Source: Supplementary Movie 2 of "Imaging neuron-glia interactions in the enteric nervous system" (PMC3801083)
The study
A technical report on live imaging of enteric neurons and glia, the nerve and support cells in the gut wall. The two lie so close together that it is hard to tell which one a calcium signal comes from; the authors present imaging, analysis and genetic tools for this, in animal and human tissue.

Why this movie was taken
It tests a genetically encoded calcium sensor in place of a loaded dye. It shows a myenteric plexus ganglion dissected from the colon of a Wnt1-Cre;R26R-GCaMP3 mouse, in which neural crest derivatives (enteric neurons and glia) express GCaMP3, brighter when calcium rises. During the recording an interganglionic connective (a fibre tract between ganglia) is stimulated electrically (2 s, 20 Hz). Single grayscale panel; neurons and glia are not marked by separate colours. Scale bar 50 µm. The frame interval and the moment of stimulation are not stated, and no clock is printed.

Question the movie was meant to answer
Does GCaMP3 fluorescence change in this ganglion when a connective is stimulated electrically, and if so where and when?

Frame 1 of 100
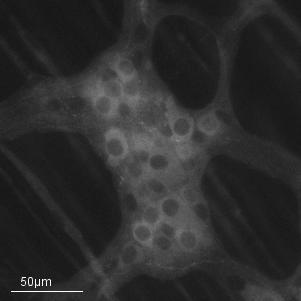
This is a myenteric ganglion, one node of the nerve network between the gut's two muscle layers that drives local motility reflexes. Neuron cell bodies and glia are packed inside it, and interganglionic connectives carry axons, with accompanying glia, to neighbouring ganglia. Because both cell types descend from neural crest, Wnt1-Cre switches on GCaMP3 in both, while the muscle beneath stays largely dark. The thin parallel strands crossing the gaps are probably fine nerve bundles running along that muscle.

Many cells appear as rings around a dark, round centre about 10–12 µm wide. GCaMP3 is largely kept out of the nucleus, so these are probably neurons with sensor-filled cytoplasm. The haze between them probably mixes glia, neurites and out-of-focus cells, which is why assigning a signal to a cell type is difficult.

Stimulating a connective should fire its axons. Calcium could then enter cell bodies reached by antegrade synaptic input or by spikes travelling back along their own axons; in other enteric preparations, glia follow later, as transmitters such as ATP reach their receptors.

For now the ganglion looks to be at rest: fluorescence is low and fairly even, and ring brightness differs only modestly, which may reflect expression or focus as much as calcium. This frame is the baseline for judging any response.

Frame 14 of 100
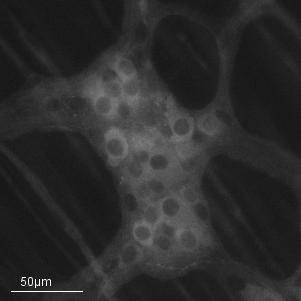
The ganglion is still at rest. No cell body, haze between cells or connective brightens beyond frame-to-frame flicker, so the stimulus has probably not been delivered yet, or has not evoked a detectable calcium rise in this plane.

The same neuron-like rings stay the brightest and their nuclei stay dark. A calcium transient would normally rise and decay, so this constancy favours stable differences in GCaMP3 level, resting calcium or focus over ongoing activity. One soft patch beside the large ring near the right-hand connective is the exception: it fades steadily by about 7% over the first ten frames, roughly twice as much as the tissue around it, and then levels off. This cell may be finishing an earlier calcium transient, although a slight focus shift or bleaching could account for part of so small a fall.

Quiet fluorescence does not prove electrical silence. In other neurons, GCaMP3 often misses single spikes and reports bursts better, because several spikes must add up their calcium entry. A 20 Hz train should favour that kind of summation, and this steady baseline should make a response easy to recognise.

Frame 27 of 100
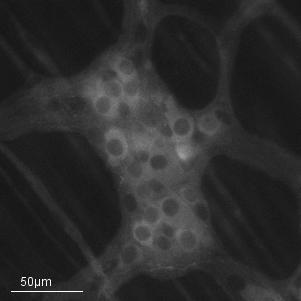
One cell beside the large neuron near the right-hand connective is raising its calcium while the rest of the ganglion stays at baseline. Its GCaMP3 signal is faintly up by frame 16, climbs over the next several frames and is still high at frame 27. Neighbouring rings hold steady, so a focus shift is unlikely to explain it. Because this is the soft patch that looked fainter earlier, that dip may have been real calcium recovery rather than focus.

The cell is compact, wedge-shaped and about 10 µm across, with no clear dark nucleus. That, with the gradual, sustained rise, hints at a glial cell releasing calcium from internal stores, but a neuron lying partly out of focus remains possible.

A 20 Hz train would be expected to recruit axons and several cells nearly together. With the connectives and other cell bodies unchanged, this is probably spontaneous activity before the stimulus, though a weak, selective response cannot be excluded.

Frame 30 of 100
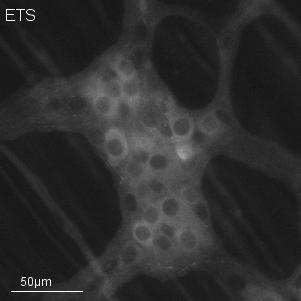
The train to the connective is now being marked: "ETS", probably electrical train stimulation, first appears at frame 30, and the ganglion may already be starting to respond. GCaMP3 rises faintly but together in all the connectives and through the ganglion, by only about 1–4% of its resting signal, which is well above the flicker of frames 27–29. No connective clearly leads, so this gives no direction of spread.

Spikes cross a ganglion this size in well under a second, whereas GCaMP3 needs calcium to build up over several spikes, so this frame probably catches only the start of the 2 s train. The label's exact alignment with the first pulse is unknown, and blending of neighbouring frames during processing could also produce so faint and general a rise.

The wedge-shaped cell beside the large neuron remains high, with no large new step. Because its rise began some 15 frames before the label, the marker supports spontaneous activity rather than a weak evoked response. Its cell type is still unresolved, and its raised starting level could mask a modest evoked rise there.

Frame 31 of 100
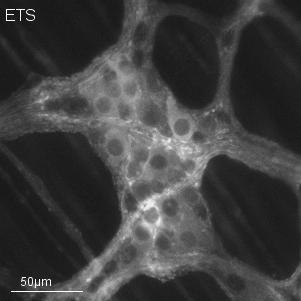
The stimulated axons have now loaded with calcium: within one frame, GCaMP3 brightens strongly along all the visible connectives and in fibre bundles crossing the ganglion, reaching about four fifths or more of its peak in most tracts. One bundle runs diagonally from the lower-left connective toward the right-hand one, and another crosses from the left connective. Spikes probably open voltage-gated calcium channels along axons and at varicosities, and the train sums the entry. Bead-like spots also light up along strands in the muscle-filled gap beside the ganglion, which supports these strands carrying nerve fibres. The spread is too fast to show direction, and its fibrous pattern favours axons over glia, though glia among them cannot be excluded.

Most cell bodies respond less. The large neuron near the right-hand connective brightens by about half through its cytoplasm and a tapering extension, and a small wedge of signal between two cells in mid-ganglion rises by a similar amount. Lower down, signal doubles around one cell, either its own cytoplasm or a basket of active terminals that could excite it.

Some resting rings have softened or faded, most clearly beside the right-hand connective, so a small focus shift, perhaps from muscle contraction, probably sharpens some fibres too. The wedge-shaped cell can no longer be separated from the bright fibre mesh.

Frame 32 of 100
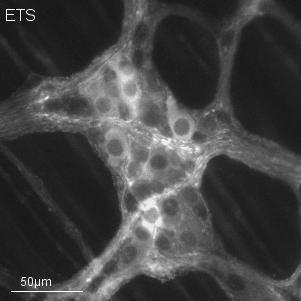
The response is now strengthening inside cells: while the axons approach their peak, calcium rises sharply in one cell of the upper cluster. GCaMP3 brightens within one frame around a round profile and above and below it, while the adjacent neuron-like rings rise much less. That selectivity argues against a focus shift.

The round profile sits where a ring with a dark centre about 10 µm wide was already visible at rest, so the bright areas are probably the irregular cytoplasm of that neuron around its nucleus. Synaptic input from the active axons, or spikes travelling back along its own axon, could open its calcium channels. A glial cell wrapped around it remains possible, because both cell types carry the sensor.

The lower bright cell intensifies too, its angular extensions wedged between neighbours, so a glial wrap should also be considered there. The small wedge in mid-ganglion, about 75% above rest, joins the cells with a clear response; its cell type is open. The large neuron near the right-hand connective and the ring-shaped neuron opposite rise around their dark nuclei, consistent with spike-driven calcium entry. The fibre bundles stay bright, so axonal calcium remains raised.

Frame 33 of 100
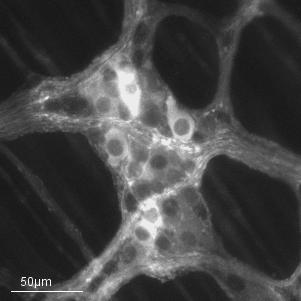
The evoked response is now growing most in a few cells, just as the stimulus label disappears. If the label spans the 2 s train, these frames are between 0.5 and 1 s apart, and this strong cellular rise lags the main axonal one by about 1–2 s. Such a lag could reflect slower synaptic excitation, calcium adding up over many spikes in a large cell body, or release from stores; it does not separate them. In other myenteric work, 20 Hz trains evoke both fast and slow synaptic potentials (PMC6504831).

The brightest cell in the upper cluster now fills with calcium as one angular, tapering unit about 35 µm long. Its round centre is probably the nucleus seen at rest, made to look small by glare from the cytoplasm, and its size suits a neuron better than a glial cell.

The lower cell's signal extends to rim an adjacent dark nucleus, either a glial process wrapping that neuron or the neuron responding. The two large ring-shaped neurons keep rising, the one near the right-hand connective to about twice its resting signal. The round cell beside the brightest one is rising as well, by about half. Cells away from these groups rise much less, little more than the haze. The fibre bundles remain bright, so axonal calcium has not yet clearly cleared.

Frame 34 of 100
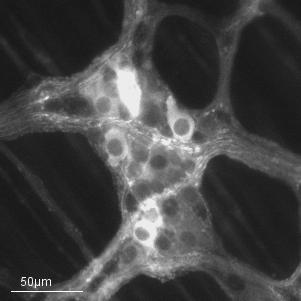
Calcium is still climbing in the few strongly responding cells after the stimulus label has gone, so their rise is outlasting the train. Slow synaptic excitation or receptor-driven store release would explain this, but so would continued firing or GCaMP3's own lag.

The brightest cell in the upper cluster now hides its nucleus. Its signal is at the display limit, and glare from cytoplasm above and below could fill the centre, so this does not show nuclear calcium entry. A solid body about 35 by 15 µm is large for an enteric glial cell, which keeps a neuron as the likelier reading.

In the lower group, the partial rim has strengthened into a thick, closed ring around a dark nucleus about 10 µm wide. That favours a second responding neuron over a thin glial wrap, though the boundary with the cell above stays unresolved.

The two large neurons are also still rising: the one near the right-hand connective has about doubled its resting signal, and the one opposite has gained about 75%. The round cell beside the brightest one is up by some 60%, more than glare alone should give, because tissue on the other side of the bright cell gains only about half as much. The fibre bundles hold most of their calcium, with the first slight loss in the connectives. Many cells elsewhere rise only modestly, partly through out-of-focus haze.

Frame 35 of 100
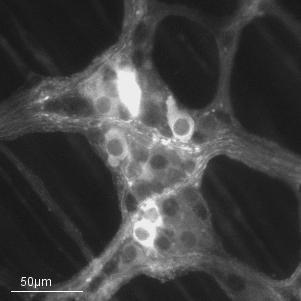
Calcium in the axons is now clearly falling while the strongly responding cells stay loaded. The connectives lose roughly a quarter of their evoked signal by this frame, and the diagonal bundle and the fibres along the lower edge of the ganglion dim too, although all remain well above rest. Inactive rings do not soften further, so this is mainly calcium rather than focus. With the train over, calcium entry has probably slowed, and thin axons, with much membrane for little volume, can pump calcium out quickly.

The upper cell and part of the lower pair remain at the display limit, so their peak is hidden, but the unsaturated rim of the later lower cell is still brightening. Larger cell bodies clear calcium more slowly, and continued firing, slow excitation or store release could also hold it up. The large neuron near the right-hand connective stays bright around its nucleus, while the ring-shaped neuron on the opposite side of the ganglion dims slightly, an early recovery. The round cell beside the upper responder is about at its peak. No new cell clearly joins in, so recruitment seems to have paused.

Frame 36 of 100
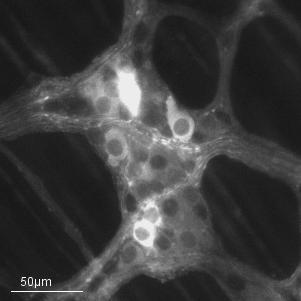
The two responding cells in the lower group are now parting ways: the one next to the diagonal bundle is losing calcium, while its neighbour stays near the display limit. The first cell was bright by frame 31 and the neighbour rose about two frames later, so the earlier responder is also recovering first. Its drive may simply have ended sooner, or it may clear calcium faster.

As the glare shrinks, a boundary appears between them, and each shows a cytoplasmic rim around its own nucleus about 10 µm wide, like neighbouring neurons. That makes two neurons more likely, though axon terminals or a thin glial wrap could still contribute to the first cell's angular extensions.

Axonal calcium keeps falling, to roughly half its peak rise in the connectives. The ring-shaped neuron opposite the right-hand connective follows closely, having lost nearly a third of its rise, while the large neuron beside that connective only begins to dim. The upper cell remains saturated, so its decay could be hidden. No new cell clearly joins.

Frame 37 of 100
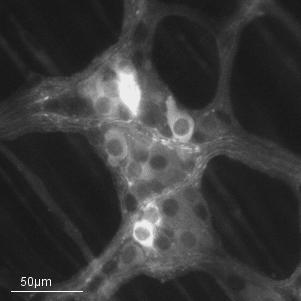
Calcium is now falling in axons, in both large neurons and in the earlier-responding lower neuron, while the strongest responders are only beginning to follow. The connectives have lost more than half of their rise, and the lower neuron's rim is fainter and patchier. Its neighbour's thick ring has narrowed slightly, which suggests recovery is starting there too. The upper cell's core is still saturated, but its upper end has softened, probably early decay.

The large neuron near the right-hand connective has given up nearly a third of its rise, and the ring-shaped neuron opposite about half. Both cleared little by frame 34, so neurons differ in the speed of recovery as well as in the size of their response.

Mid-ganglion, the small wedge between a neuron-like ring and the next cell is dimming too, from a peak nearly 80% above rest at frames 33–34. It therefore took part in the evoked response, although its rim looks crisper as fibres fade and the tissue relaxes back into focus. Its concave fit between cell bodies is compatible with glia, but its fast rise and fall with the axons would equally suit neurites or neuronal cytoplasm.

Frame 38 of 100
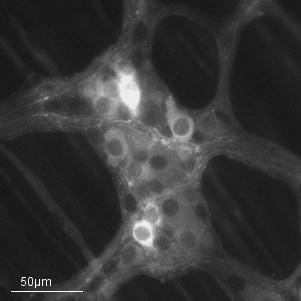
Recovery now reaches the strongest responders: the upper cell's calcium is falling, since its saturated core has shrunk and its upper end has dropped below the display limit, and the lower neuron's thick ring is thinner. Axonal calcium declines further along the diagonal bundle and the strands entering the right-hand connective. The large neuron beside that connective has now lost about half of its rise, and the ring-shaped neuron opposite about two thirds, so these two are well ahead of the strongest responders. Nearby nuclei are slightly crisper while the strands blur, so a small focus shift may add to the fibres' fading.

Around the earlier-responding lower cell, the fading signal resolves into thin, broken, curved strands, close to the end of the diagonal bundle. I leaned too firmly on cytoplasm at frame 36: a basket of axon terminals or glial processes could make this pattern too.

Beneath the bright fibres near the right-hand connective, a soft patch is separating again where the wedge-shaped cell lay. It probably is that cell, unmasked as the fibres dim rather than newly activated, and it is already slightly dimmer than just before the train.

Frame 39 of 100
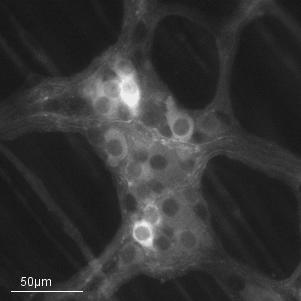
Calcium is now clearly falling in the strongest upper responder: its saturated area has shrunk to the lower half of the cell, and a greyer, rounded centre is reappearing above it, where the nucleus was seen at frame 33. This supports glare from the surrounding cytoplasm having hidden the nucleus, though nuclear calcium that rose and fell cannot be excluded. If the label spanned the 2 s train, the fall becomes unmistakable roughly 3–7 s after its end, well behind the axons. Slow pumping from a large, heavily loaded cell body, lingering firing or store release could each explain that lag.

The lower neuron still holds a bright ring but has also lost about a quarter of its rise, while the curved strands around its earlier-responding neighbour fade into a softer rim. The two large ring-shaped neurons are further along: the one near the right-hand connective keeps about a third of its rise and the one opposite about a quarter. Their steady decline follows that of the axons by one to three frames, which fits spike-driven calcium being pumped out after the train. The diagonal bundle dims further, and no new cell joins in.

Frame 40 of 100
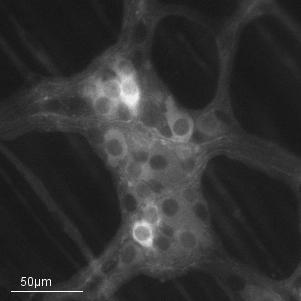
The strongest upper responder keeps clearing calcium, and as its glare recedes it looks more like a neuron. Its rounded nucleus now stands out above a bright wedge of cytoplasm, and at about 10 µm across it is close in size to the nuclei of neighbouring neurons, although shape alone cannot settle the cell type. The wedge probably stays brightest because more sensor-filled cytoplasm lies there, so this need not mean calcium is trapped at one end.

The bead-like spots along the fibres below the large neuron, probably varicosities, have faded sharply. Quiet cells nearby keep the same sharpness, so most of this loss is probably axonal calcium being cleared. The large neuron is also close to rest, with only about a quarter of its rise left, whereas the lower neuron's ring keeps nearly two thirds. Cells therefore recover at very different rates, from nearly as fast as the axons to several frames slower.

The round cell beside the upper responder is slower still, keeping about 70% of its rise as glare fades around it. No new cell joins in.

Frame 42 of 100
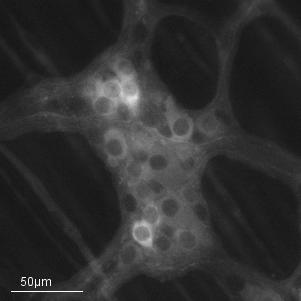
The upper responder is now quickly giving up its calcium: the wedge of cytoplasm below its nucleus has dropped from the display limit to a small bright patch over two frames, so pumping and reuptake now outpace any remaining entry or release. The lower neuron clears at a similar pace, down to a little under half of its rise, so these two strong responders recover nearly in parallel, several frames behind the axons.

Beside the upper cell, the rims of two neighbours now stand out as its glare shrinks. They are not joining late: both rose with the train and are declining. The round one keeps about two thirds of its rise while the other has lost most of its own. Because tissue on the far side of the upper responder is almost back to rest, glare cannot explain the round cell's signal. It probably holds its own calcium, through prolonged excitation or slow clearance.

The last bead-like varicosities have almost gone, as axonal calcium nears rest. Around the earlier lower responder, the broken strands give way to a thinner, smoother rim, which suits a neuron's own cytoplasm with overlying fibres now dimmed. The large neuron is within about a tenth of its rise from rest.

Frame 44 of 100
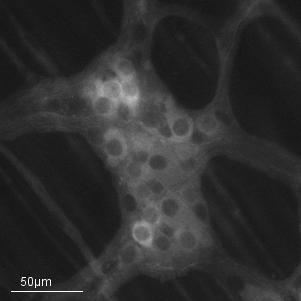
Calcium clearance is now the main process in every strong responder. The upper cell's cytoplasmic wedge, already below the display limit, falls to under half of its visible rise, leaving a greyer patch below its nucleus. The lower neuron's ring is down to about a quarter, and its earlier-responding neighbour keeps only a faint rim. Pumps at the plasma membrane and uptake into stores probably drive these falls, with GCaMP3's own decay adding some delay.

The round neighbour beside the upper cell keeps a bright, crisp rim even as that cell fades, so it now looks about as bright. It still holds well over half of a rise that began with the train, which makes it the slowest cell in the ganglion to recover. In other myenteric work such 20 Hz trains evoke slow synaptic depolarisations (PMC6504831), so prolonged excitation is one possible cause; weak calcium extrusion is another.

The large neuron near the right-hand connective is almost back to rest, and the thin fibres beneath it fade too. The wedge-shaped cell that was active before the train has also returned to about its level before that rise, so its spontaneous episode has ended.

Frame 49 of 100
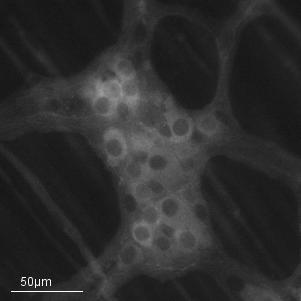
The ganglion is settling back toward rest as most loaded cells finish their calcium clearance. The upper responder's wedge fades step by step until only about a seventh of its visible rise remains, and the lower neuron's ring is back to its resting brightness. The upper cell's fall is gentler than over frames 40–44, which fits pumps and exchangers slowing as calcium nears its resting level, although display saturation hid the start of the decay.

The round neighbour beside the upper cell now outshines it, because it is still recovering: about 40% of its evoked rise remains. Its decay is gradual and began from a peak around frames 34–35, so this is a slow transient rather than high sensor content or raised resting calcium.

The large neuron near the right-hand connective and the ring-shaped neuron opposite are at rest. The wedge-shaped cell that was active before the train has sunk somewhat below its level of frame 14, compatible with a cell that was slightly active even then. No second wave of neuronal or glial activity is visible.

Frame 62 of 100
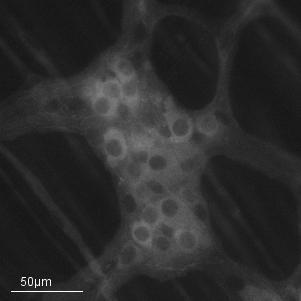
The ganglion has nearly finished recovering, and the slow tail of calcium clearance is now confined mainly to the round neighbour in the upper cluster. The strong responder itself is back at rest by about frame 55, as expected when pumps bring calcium close to its set point.

The round cell keeps dimming, from about 40% of its rise at frame 49 to roughly 10% now, and only part of its rim still stands out. Its transient has therefore lasted about 30 frames, far longer than in any other cell here. Bleaching is an unlikely cause, because the large neuron near the right-hand connective and the lower neuron's ring hold their signal.

If the label spanned the 2 s train, some 15–30 s have passed since it ended, and no distinct delayed glial wave has appeared in this plane. In mouse submucosal ganglia the same kind of train also evoked no delayed glial response unless VPAC2 receptors were blocked, when glia followed after about 20 s (PMC5403822). Weak or out-of-focus glial responses could still be hidden in the haze.

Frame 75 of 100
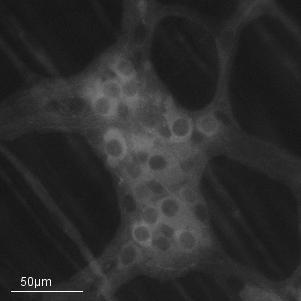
The ganglion has returned to a steady resting state, with calcium entry and removal roughly balanced again almost everywhere. The only trend is in the round neighbour of the former strong responder: its cytoplasm and nucleus are back at their starting level, and just a short arc of its rim is still fading. This is the last of its slow calcium clearance. Cells in the lower ganglion keep nearly the same sharpness, so no large focus shift is needed to explain it.

The large neuron near the right-hand connective, the ring-shaped neuron opposite and the lower responder all hold their signal. Their remaining brightness therefore probably reflects sensor content and resting calcium rather than unfinished recovery.

If the label spanned the 2 s train, roughly 20–45 s have now passed since it ended. No cell repeats the spontaneous rise seen before the train, and neither rebound firing nor a delayed glial wave is detectable. The train thus evoked one transient episode, without visibly switching the network into sustained activity.

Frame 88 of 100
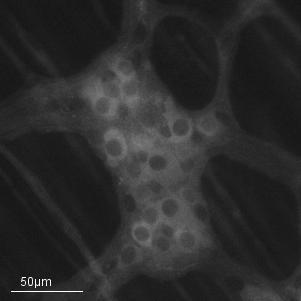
The ganglion stays at rest, with no calcium transient in any cell body, connective or the haze between cells. The last remnant of the evoked response disappears: the bright arc on the rim of the round neighbour fades to its resting level by about frame 80. Elsewhere, neither the upper cluster nor the lower ganglion changes appreciably in sharpness or brightness.

The large neuron near the right-hand connective, the ring-shaped neuron opposite and the lower responder keep nearly constant cytoplasmic signal. That supports a stable resting set point in each cell and argues against strong bleaching or lasting calcium overload from the train.

If the label spanned the 2 s train, about 30–55 s have passed since it ended. That is longer than the roughly 20 s delay of train-evoked glial responses seen in mouse submucosal ganglia when VPAC2 receptors were blocked (PMC5403822). None is detectable in this plane, although weak or out-of-focus responses, and single spikes too small for GCaMP3, could still be missed.

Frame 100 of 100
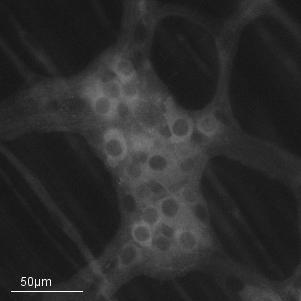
The ganglion ends the recording at rest, with no new calcium transient in its cell bodies, fibres or connectives. Brightness and sharpness stay practically constant from frame 88 in the upper cluster and in the lower ganglion, so resting calcium is steady and even the slow recovery of the round neighbour is over. The fine lines between cell bodies in the lower ganglion, probably neurites or thin glial processes, do not flash as the fibres did during the train.

Within this plane, then, GCaMP3 does report the stimulus: axons respond strongly within about a frame of the label, several cells, most of them probably neurons, reach their peak over the next few frames, and axons recover before the strongest cell bodies. The round cell in the upper cluster recovers last.

If the label spanned the 2 s train, the quiet after it extends to roughly 35–70 s from its end, apart from that slow recovery. A glial contribution remains unresolved, because both cell types carry the same sensor.

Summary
This ganglion relays signals between connectives, whose axons cross it and contact its neurons. Neurons and glia both carry GCaMP3. At first it rests, apart from one wedge-shaped cell whose calcium rises by about half from frame 15, before the train. The stimulus label appears at frames 30–32. If it spans the 2 s train, frames are 0.5–1 s apart.

A faint, general rise accompanies the label at frame 30. By frame 31, fibre bundles and connectives brighten strongly, probably as spikes open axonal calcium channels. Over the next frames an upper cell and two lower cells rise most. A large neuron about doubles its signal and a ring-shaped neuron opposite gains about 75%; a round cell in the upper cluster and a small wedge in mid-ganglion rise clearly too. Many other cells rise little more than the haze. Synaptic input or spikes travelling back along axons could load the neurons.

Axons fall to half their peak rise by frames 36–37, the two ring-shaped neurons by 37–39, and the upper and later lower responders by about 41–44, probably through pumping and store uptake. The round cell reaches half only around frames 47–49 and rests by about 75–80. The rest of the ganglion is quiet from about frame 55 to frame 100.

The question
Yes, GCaMP3 fluorescence changes with the stimulus. It rises faintly as the label appears, and axon bundles and connectives respond strongly at frame 31. Cell bodies begin to rise with them and peak around frames 34–36, in the upper cluster, along the ganglion's flanks and in the lower ganglion. Recovery runs from frame 35 to about 55 in most cells, and to about 80 in one.

The movie answers whether, where and when clearly at the level of structures and frames, but only partly in detail. The exact pulse time is unknown, saturation hides the strongest peaks, and a small focus shift around the train alters some outlines. It does not establish whether glia respond, because both cell types share the sensor. A companion recording of the same ganglion with ATP shows that this sensor and plane can report a broad signal filling the spaces between neurons, with many nuclei left as dark holes; nothing on that scale follows the train, though weaker glial responses could be missed. One trial without a blocker cannot separate synaptic from direct activation.

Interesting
1. One cell raises its calcium before the train (frames 15–30) and is back to its earlier level by about frame 44. This could be spontaneous glial or neuronal activity. I am sure of the rise, but not of the cell type. With ATP, the same spot responds late and for long, so the cell there is probably sensitive to purines, directly or through its neighbours. Longer unstimulated recordings, then staining for HuC/D and S100β or Sox10, would test its identity.

2. Many fibres respond, but few cell bodies do so strongly (frames 32–37). The train may engage a selected circuit while other axons simply pass through. Selectivity in this plane is clear, but its cause is uncertain. Repeat trains in several focal planes, with hexamethonium to block nicotinic input and tetrodotoxin to block spikes, then neurochemical staining.

3. A round cell beside the upper responder rises with the train but recovers far more slowly than any other cell (frames 31–80). Glare cannot explain it, because tissue at a similar distance on the other side of the bright cell returns to rest by about frame 42. Slow synaptic excitation, as 20 Hz trains evoke in other myenteric neurons (PMC6504831), or weak calcium extrusion could prolong it. I am fairly sure of the slow decay, but not of its cause. Repeat trains with blockers of tachykinin, purinergic or metabotropic glutamate receptors would test the first idea; comparing its decay with a brief direct depolarisation would test the second.

